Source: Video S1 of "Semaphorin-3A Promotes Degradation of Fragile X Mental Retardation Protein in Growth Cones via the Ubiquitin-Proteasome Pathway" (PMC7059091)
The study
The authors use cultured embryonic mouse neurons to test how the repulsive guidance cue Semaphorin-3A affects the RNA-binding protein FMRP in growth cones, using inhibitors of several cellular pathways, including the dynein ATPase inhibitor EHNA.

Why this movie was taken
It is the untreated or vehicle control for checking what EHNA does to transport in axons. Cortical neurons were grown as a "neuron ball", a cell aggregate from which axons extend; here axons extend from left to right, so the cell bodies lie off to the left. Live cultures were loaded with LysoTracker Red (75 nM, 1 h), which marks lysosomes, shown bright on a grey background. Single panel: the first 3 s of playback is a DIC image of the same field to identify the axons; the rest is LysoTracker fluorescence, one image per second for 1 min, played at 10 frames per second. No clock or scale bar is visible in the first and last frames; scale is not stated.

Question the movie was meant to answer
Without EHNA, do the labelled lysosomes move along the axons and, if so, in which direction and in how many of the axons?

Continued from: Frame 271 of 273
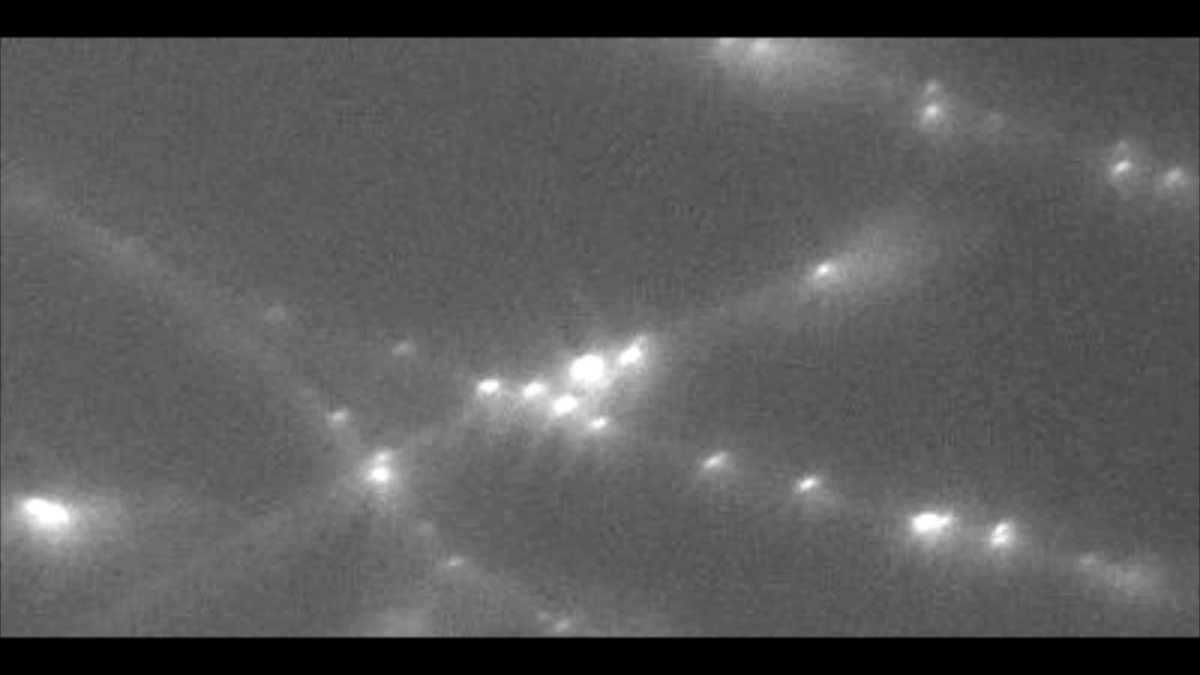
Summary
Axonal lysosomes move along microtubules, in other work hauled outward by kinesin and homeward by dynein (PMC8932522). The held DIC image (frames 1 to about 90) shows five axons, two ending in growth cones. Taking frame 91 as time zero, LysoTracker marks acidic puncta in all five.

By about 12 s, lysosomes had run toward the cell bodies in the axon descending through the first crossing and in the axon bearing the larger growth cone. From about 12 to 46 s, a small lysosome left a cluster on the long axon, probably after sliding past it, and travelled homeward, slowing later. Between about 34 and 46 s, the short axon's signal edged homeward. The uppermost axon carried a lysosome outward in jumps for about 52 s, as far as the longest homeward run, and by about 58 s another ran homeward there. Smaller outward moves occurred in the descending axon and, briefly, in the growth-cone axon.

Many lysosomes, including the large one at the bulge, made little or no net progress. Transport was therefore intermittent and selective. The whole field also drifts slowly sideways, so only movement along a shaft relative to neighbours counts, and puncta blur and lengthen late on, so late shapes are weak evidence.

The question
Yes: without EHNA, lysosomes move along the axons, mostly toward the cell bodies. Clear net movers number about eight homeward and three outward. All five axons showed some homeward displacement, brief in the short one; outward travel was prominent in the uppermost, smaller in two others. Most lysosomes paused or stayed put.

The movie answers clearly that transport occurs and is mainly homeward. It answers the count only partly: this is one field, displacements vary greatly, and a process may be a bundle; in the uppermost, lysosomes pass side by side. The best evidence is frames 91–127 (early runs), 130–229 (long-axon runner), 193–229 (short axon) and 160–265 (both directions, uppermost axon). Growth-cone polarity is visible for only two axons. In the paper's EHNA movie, puncta mostly shuttle over short stretches without comparably long runs, which fits a need for dynein, but that too is one field, and EHNA also inhibits adenosine deaminase and a phosphodiesterase (PMC2592762).

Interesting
1. Lysosomes linger around both crossings, including the large one at the bulge and the descending-axon runner, which slowed and stayed at the first crossing (frames 91–271). Contact between axons or a local swelling might slow cargo, or chance might place it there. Confidence is low; compare pause rates at many crossings and on matched bare shafts, with microtubules labelled.

2. At the first crossing, two touching lysosomes probably belonged to different axons, because one arrived along the descending axon and the other twice went out and back along the growth-cone axon (frames 128–182 and 259–271). Touching there is overlap, not fusion. On the long axon, two neighbours touched and then separated (frames 139–229), so that contact was reversible; brief content exchange remains possible. Two-colour cargo loading with super-resolution imaging would test it.

3. In the uppermost axon, lysosomes travelled in opposite directions while neighbours rested, and one went outward and back before running homeward (frames 160–265). I am confident of the movement, but not its cause. Motors or adaptors may differ between organelles, perhaps with maturity. Track pH and Rab7 or Arl8 on individual lysosomes, then acutely inhibit kinesin or dynein.

